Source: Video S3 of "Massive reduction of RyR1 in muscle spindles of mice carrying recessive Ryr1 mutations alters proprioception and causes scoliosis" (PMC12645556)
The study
The authors compare wild-type mice with mice carrying Ryr1 mutations, examining muscle spindles (stretch receptors containing small intrafusal muscle fibres), gait, skeleton, protein content and calcium signals.

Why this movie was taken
It accompanies the dissection of living intrafusal fibres used for functional measurements. The preparation is from a wild-type mouse; spindles were freed mechanically from the extensor digitorum longus (EDL) muscle by removing the surrounding extrafusal fibres. It is stimulated electrically. In the related calcium recordings, field stimulation was a single 50 V, 1 ms pulse in Tyrode's solution; whether the same pulse was used here, and when or how often it was given, is not stated. Single greyscale transmitted-light view, apparently without fluorescent markers. No clock, scale bar or labels are visible in the frames supplied; frame interval and playback speed are unknown.

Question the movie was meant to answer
How does an isolated intrafusal fibre behave when it is stimulated electrically?

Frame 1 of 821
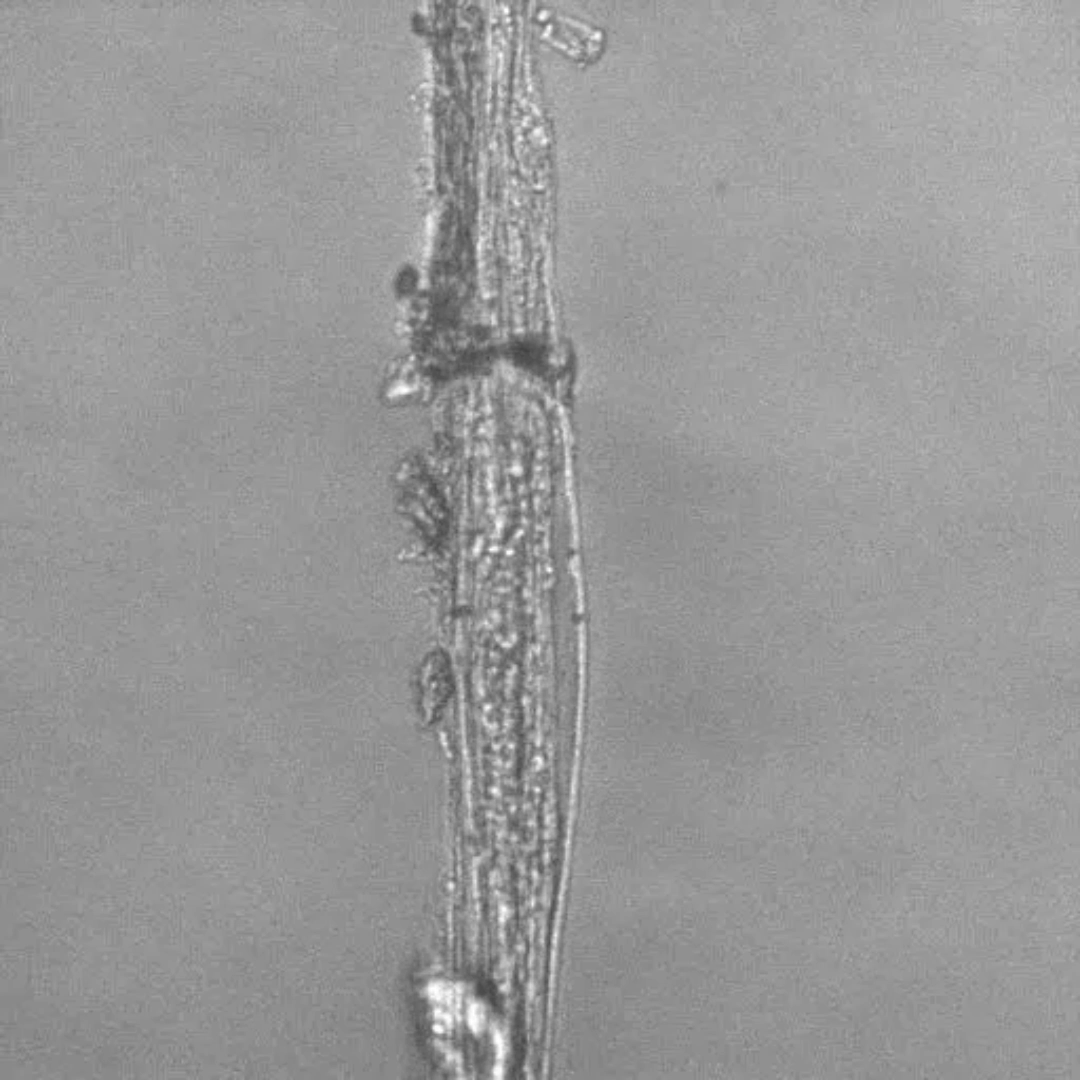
This is a living muscle spindle, a stretch receptor freed from the mouse EDL: a few thin intrafusal fibres bundled lengthwise, with most of the surrounding force-producing fibres removed. The fine outer layer bowing away from the bundle on one side is probably the capsule, with the fluid-filled periaxial space beneath it. The granular core of the widened stretch could be the equatorial region, where intrafusal fibres pack their nuclei and sensory endings wrap them, though no marker confirms this. The transverse band above it may be a fold or remnant of connective tissue, and the clumps on the flanks are probably leftover tissue.

In the animal, gamma motor axons make the striated polar regions contract, stretching the equator and keeping its sensory endings sensitive. Here, electrical stimulation is meant to excite the fibres without spinal drive. In skeletal muscle, depolarisation moves the voltage sensor Cav1.1, which opens RyR1; calcium leaves the sarcoplasmic reticulum and activates the myofilaments. The test is whether wild-type intrafusal fibres visibly shorten and then relax.

The bundle now lies extended, its long contours continuous and without obvious contraction clots, consistent with relaxed, intact fibres. One frame cannot establish excitability or resting tension, or whether a pulse has already been given.

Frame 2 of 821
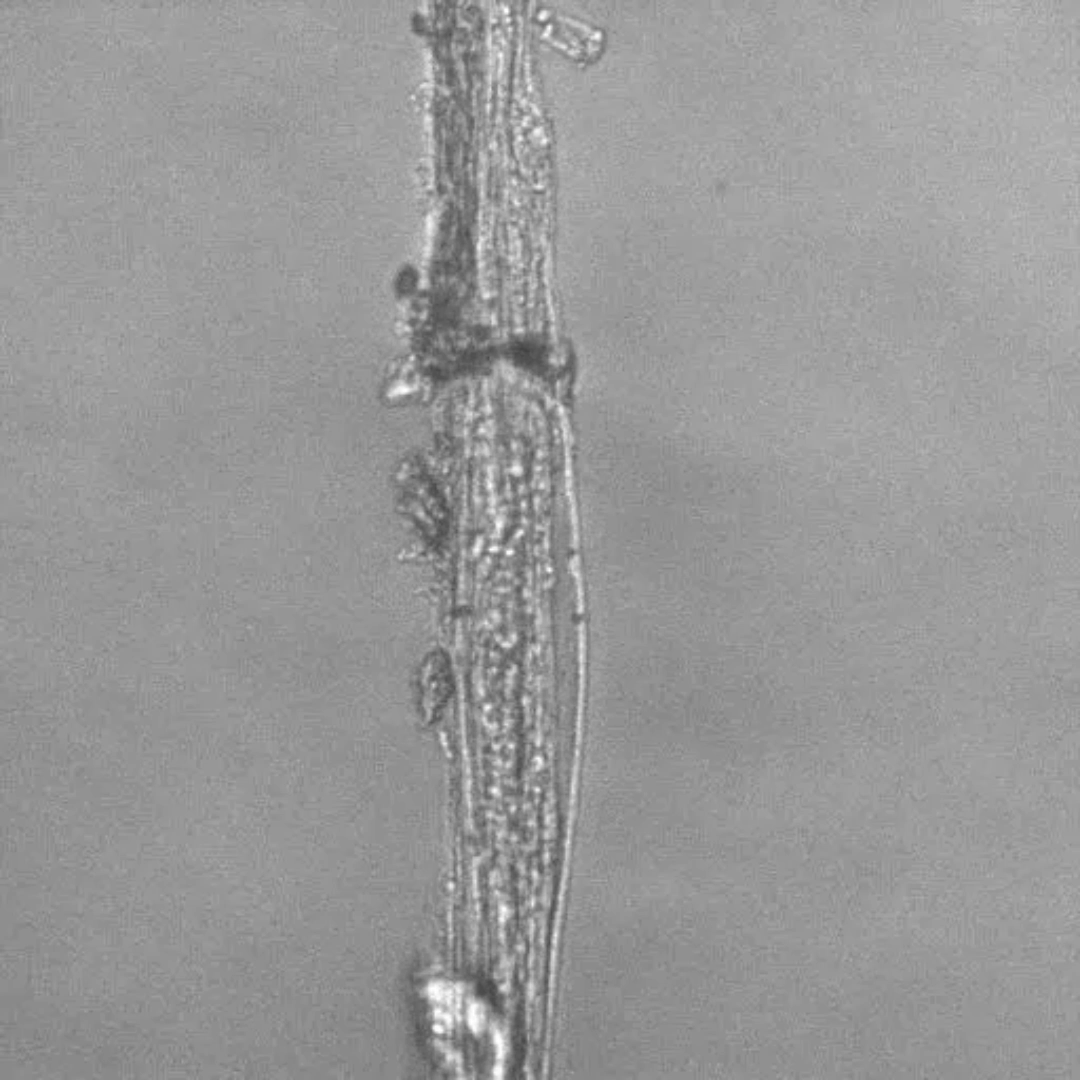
The spindle stays mechanically quiet from the first frame to the second. The intrafusal fibres keep the same length and course, the transverse band and the attached tissue remnants hold their places along the bundle, and the presumed capsule bows away by the same amount, so no shortening, buckling or local twitch is visible.

This fits fibres at rest, with cytosolic calcium probably too low to engage the myofilaments. It does not show that they are inexcitable: a pulse may not yet have been given, or it may have come too recently for force to develop, since calcium release precedes visible movement and the frame interval is unknown. A steady contraction would also look still across two frames, although the straight, uncrumpled bundle gives no sign of one. The pair is mainly useful as a baseline: the preparation is not drifting or contracting spontaneously here, so a later coordinated displacement of these remnants could be read against it.

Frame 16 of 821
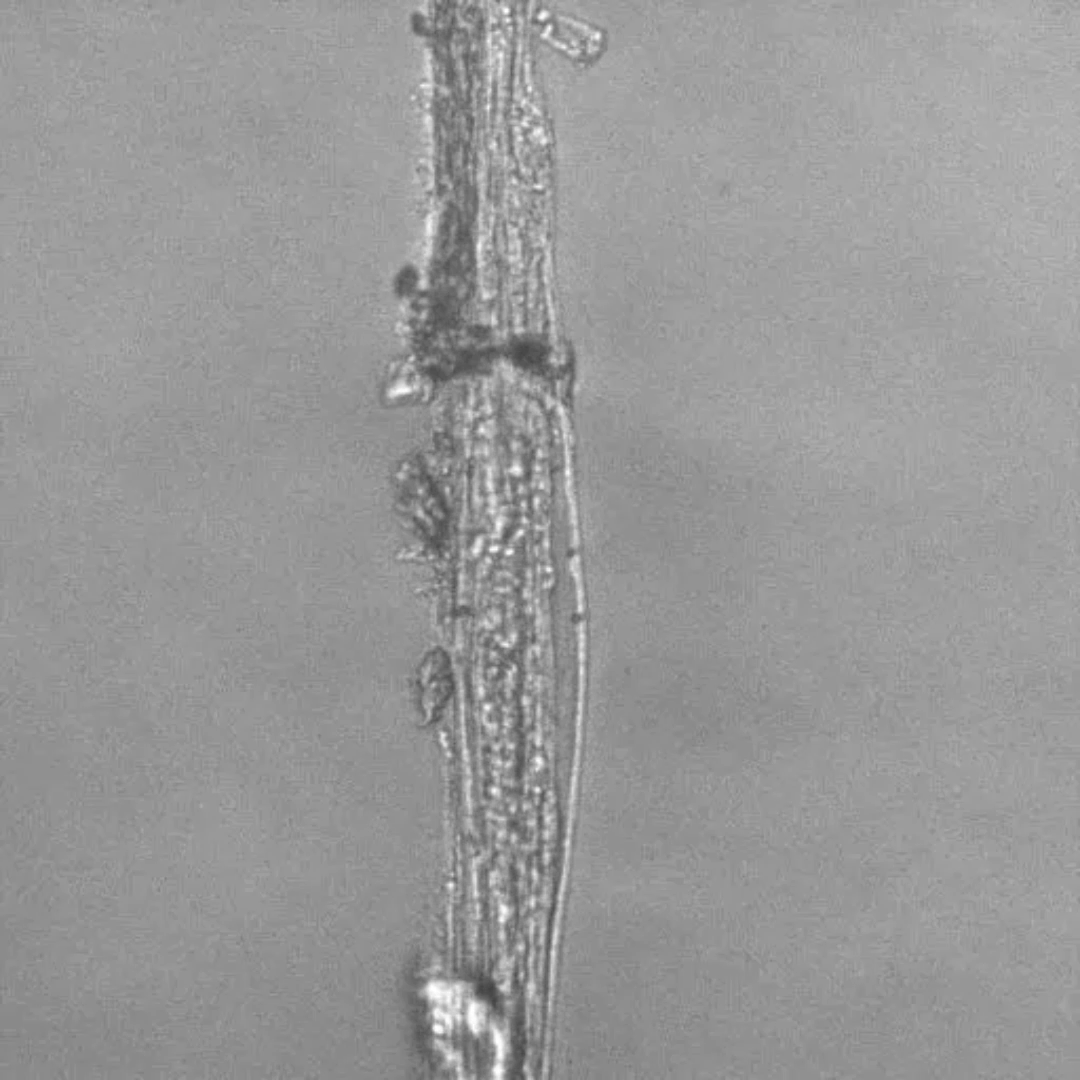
The intrafusal fibres remain mechanically quiet through frame 16. The transverse band and the tissue remnants on the flanks keep their spacing along the bundle, and the presumed capsule keeps its bow, so there is no sign of shortening, of a local twitch or of a slow return to a longer length.

The longer quiet spell extends the resting baseline: the dissected fibres show no spontaneous twitching or progressive contracture, which a badly damaged membrane leaking calcium into the cytosol might produce. It also makes it somewhat less likely that a pulse had been given just before frame 2 and force was still about to develop, because the delay from depolarisation through RyR1 opening to movement is normally only milliseconds in skeletal muscle. With the frame interval unknown, that remains a tentative inference. Most probably no effective stimulus has arrived yet, but stillness alone cannot separate this from a stimulus that failed to evoke visible shortening.

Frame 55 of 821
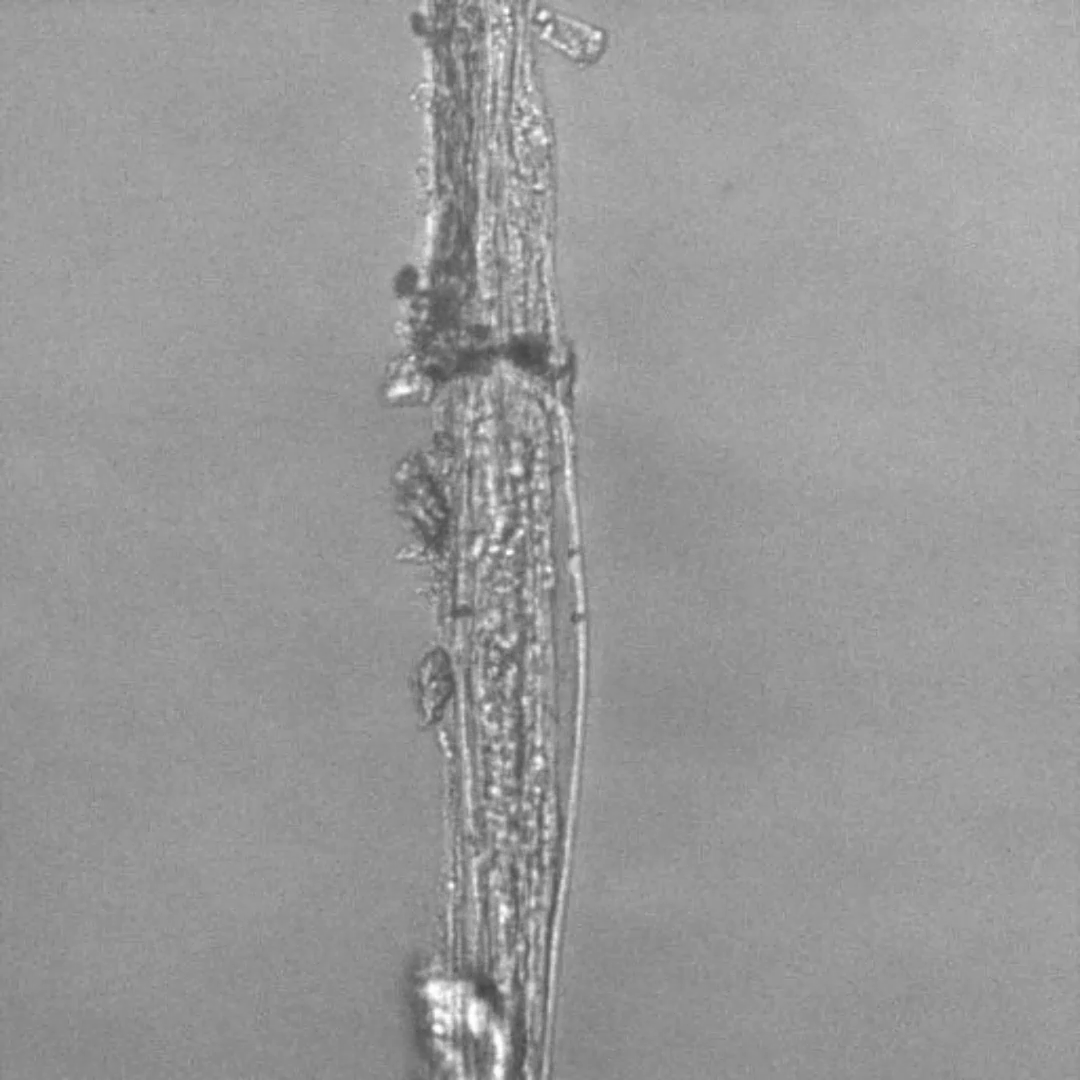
One intrafusal fibre, on the flank nearest the presumed capsule, gives a brief local contraction and relaxes fully before frame 55. Its grains start to slide lengthwise, away from the transverse band, at about frame 19, reach full excursion at frames 21 to 25 and are back in place soon after frame 33. The slide is small, about 3% of the bundle's width, but it belongs to the fibre: grains at the bundle's centre move about a quarter as far, and the far flank and the visible lower end hardly move lengthwise. The presumed capsule does not slide with it; it is only nudged sideways together with the whole bundle.

The slide peaks just past the lower flank remnant and falls away steeply beyond it, so a short stretch on that far side probably shortened and drew out the stretch nearer the band. A fast rise followed by a slower return is what a twitch should look like after one depolarisation, with calcium leaving through RyR1 and then being pumped back. Neither pulse nor calcium is visible, so electrical excitation is the likely cause, not an observed one.

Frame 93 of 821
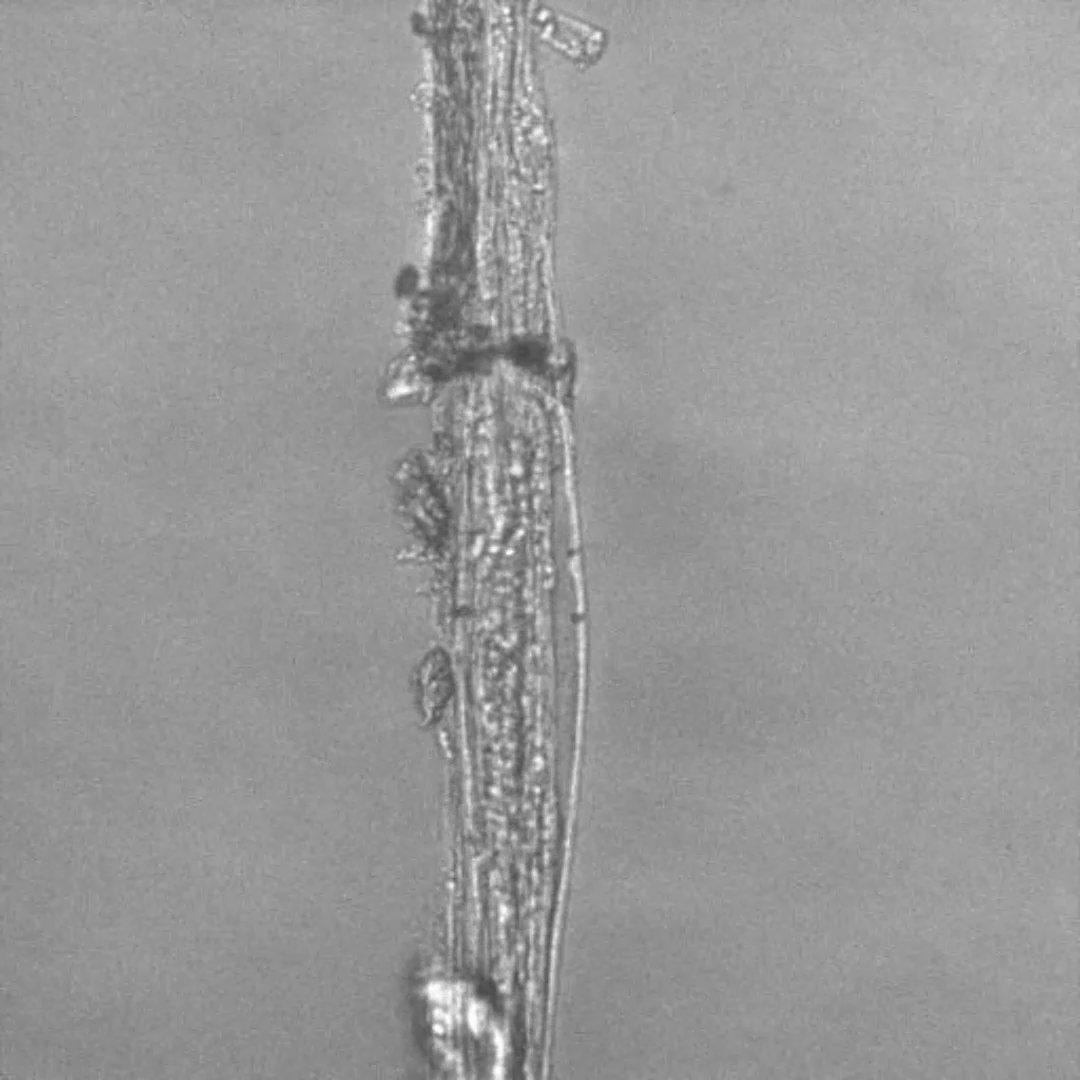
The same fibre contracts and relaxes again between frames 55 and 93, but this is a replay and not a second response. Its grains start to slide away from the transverse band at about frame 75, are fully displaced at frames 77 to 79 and have almost returned by frame 89, with the same size, place and time course as before. The image grain also matches the earlier pass, and a particle drifting in the bath jumps back to its starting place just after frame 55, so the recording has restarted. The repeat therefore says nothing about how reproducibly the fibre answers a pulse.

The shape of the movement bears on fibre type. In mammalian spindles bag1 fibres resemble slow tonic muscle, chain fibres are rapidly contracting twitch fibres and bag2 fibres are intermediate (PMC12486335). A rise within two to four frames and a return over about ten, with nothing held afterwards, fits a twitch-like fibre better than a tonic one. With the frame interval unknown, that is only a lean toward a chain or bag2 fibre.

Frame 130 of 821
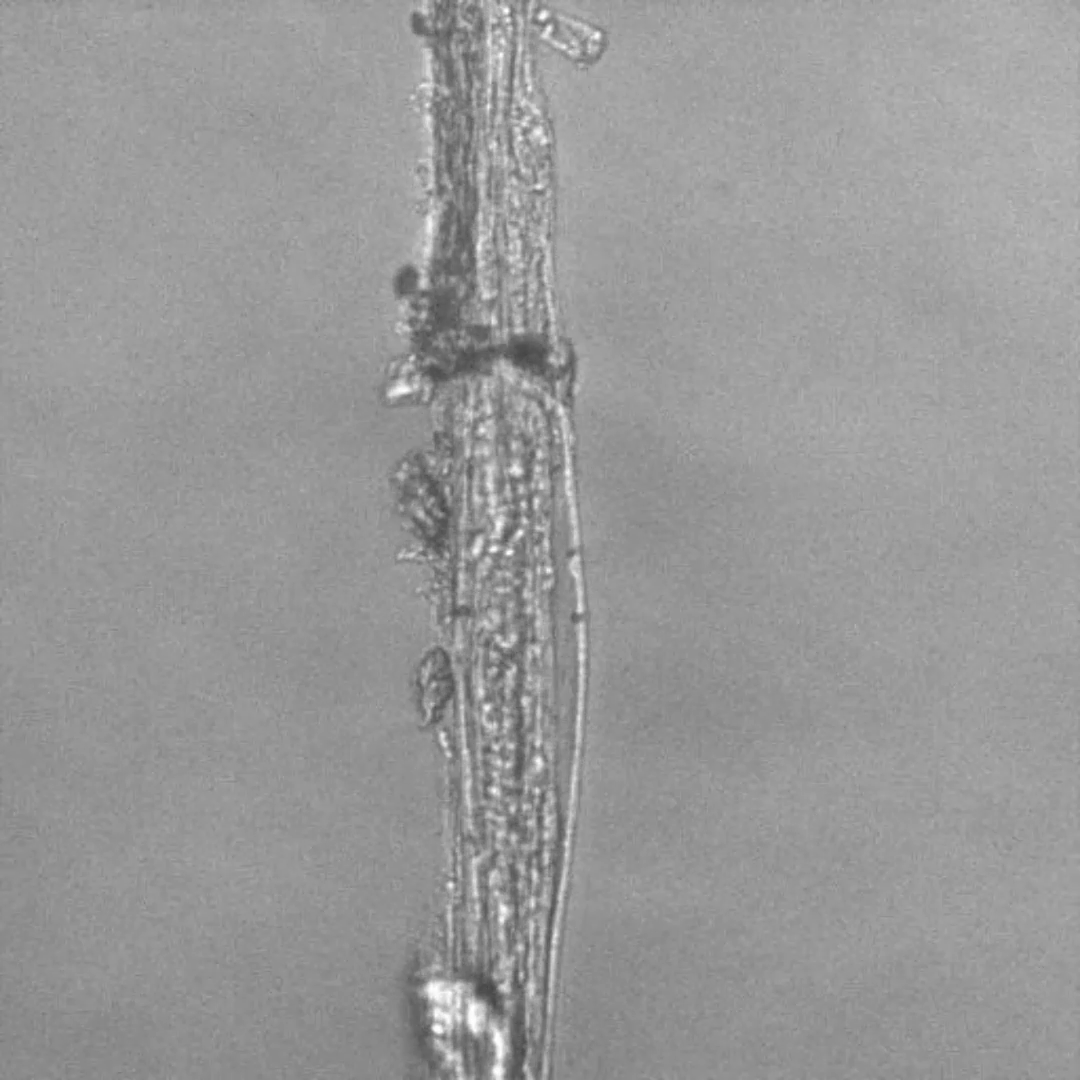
The fibre that contracted earlier lies at rest for most of the stretch from frame 93 to frame 130 and begins to move only at its end. Up to about frame 127 its grains hold their places against the transverse band, so the previous contraction has left no residual shortening. By frame 129 they have slid about a quarter of the full excursion away from the band, while the band, the flank remnants and the presumed capsule do not slide lengthwise with them: a fibre within the bundle has started to shorten while its surroundings stay put.

The recording restarts near frame 111, so the rest and this onset are again the same event replayed. A clean onset from a still fibre is what a pulse arriving at relaxed, calcium-loaded muscle would produce, although the pulse itself is not shown and leaves no mark in the picture.

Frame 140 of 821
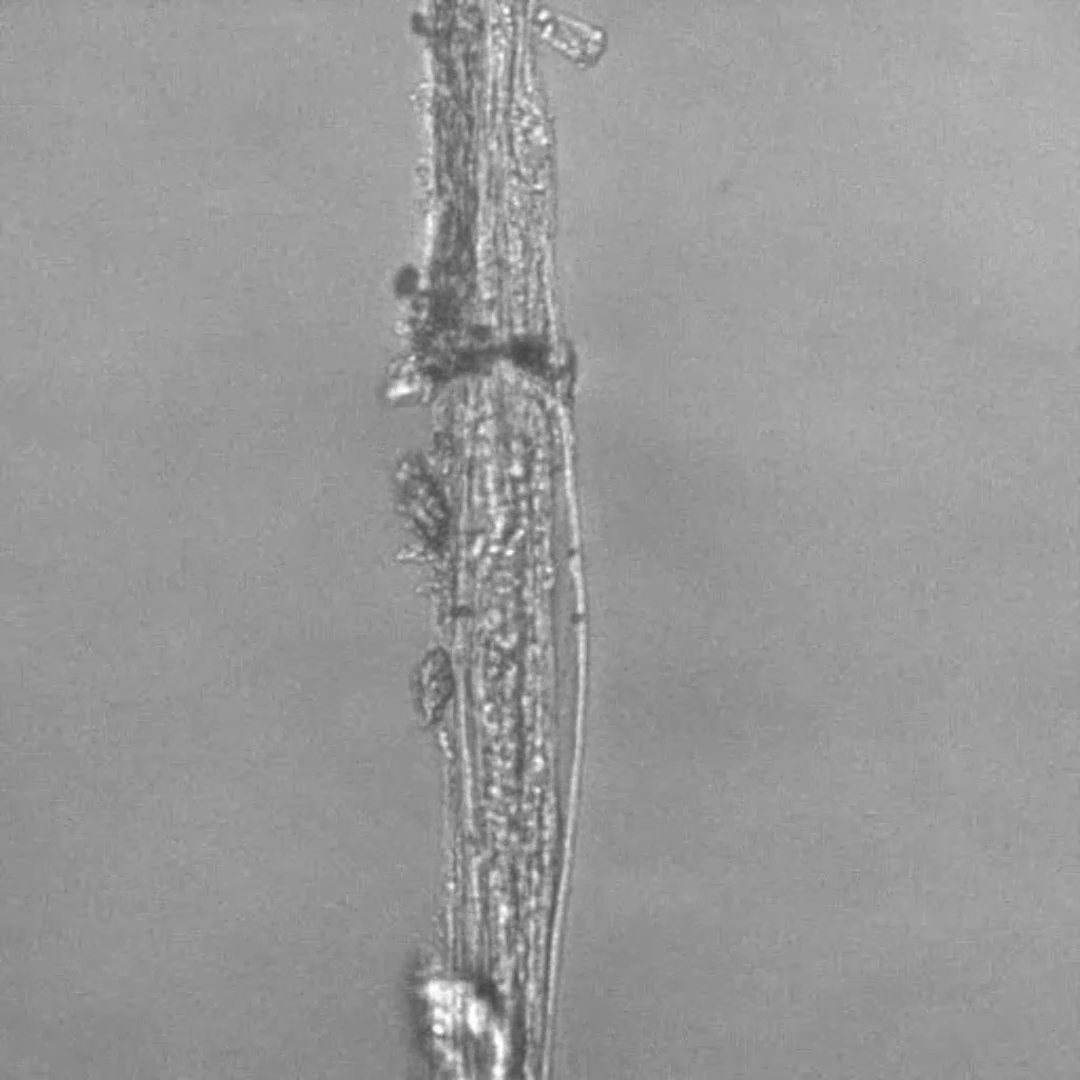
The fibre nearest the presumed capsule is at the height of its contraction early in this interval and is relaxing by frame 140. Its grains are fully displaced away from the transverse band at frames 131 and 133, by about 3% of the bundle's width, and by frame 139 roughly 60% of that slide has been recovered. Grains at the bundle's centre follow by about a quarter as much, probably dragged by their active neighbour or contracting more weakly, and the whole bundle is nudged slightly sideways.

The quick rise and slower fall fit myofilaments switched on by a brief calcium release and switched off as the sarcoplasmic reticulum takes the calcium back up, although neither step is measured. The event matches the earlier passes down to the image grain, so it remains one recorded contraction seen again, here in closer steps.

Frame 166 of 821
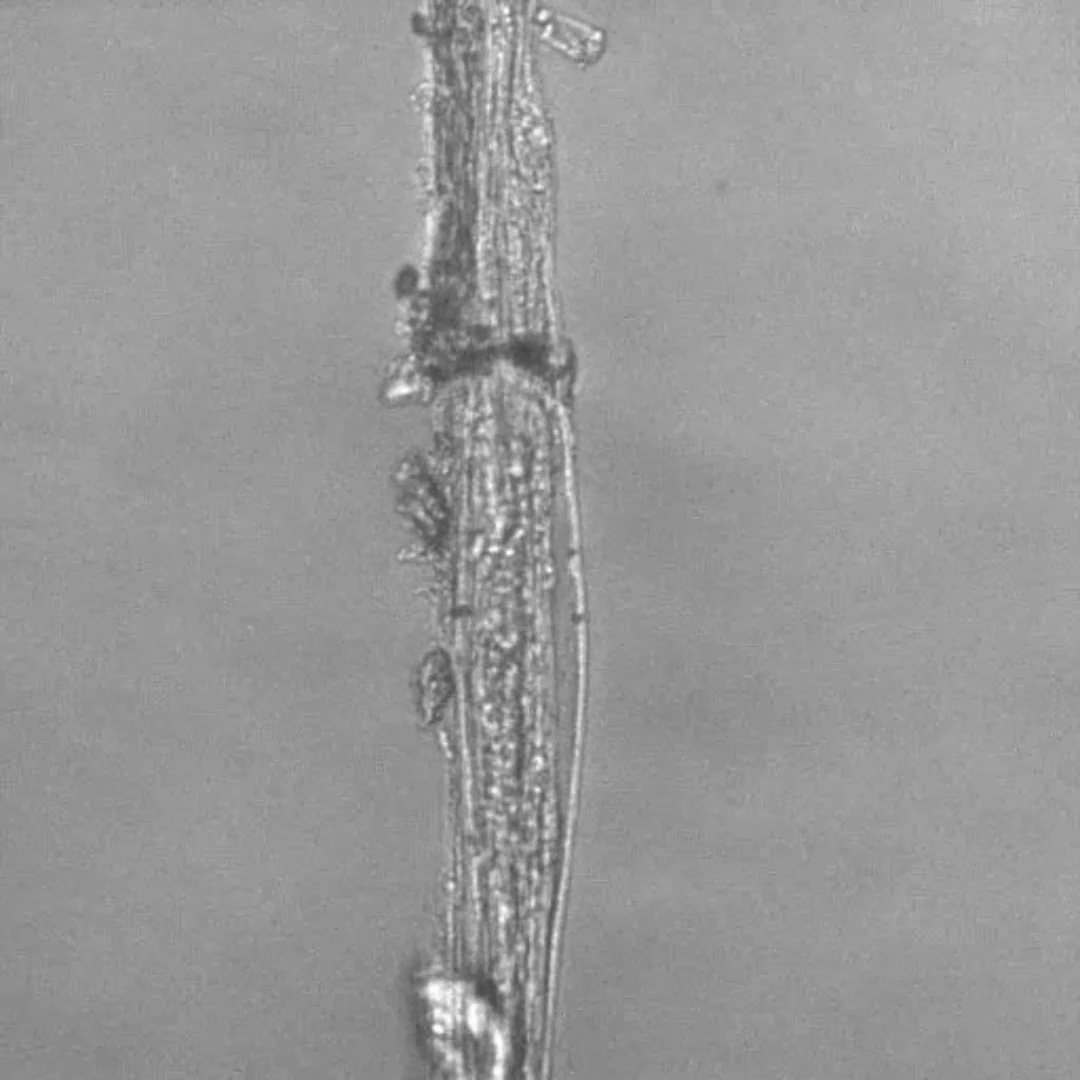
The contracting fibre completes its relaxation at the start of this interval and then stays at rest to frame 166. At frame 141 its grains are still about 15% of the full slide from their resting place, by about frame 145 they are back, and from then on they keep their spacing from the transverse band. The return to the starting geometry means that this fibre has no lasting contracture: the cross-bridges have let go, and passive tension in the fibre and its neighbours has probably drawn the grains back.

The bundle also makes a small sideways swing as it settles, shared by band, remnants and presumed capsule, so it belongs to the whole preparation and not to one fibre. The recording restarts near frame 165, which explains the slight change in sharpness there.

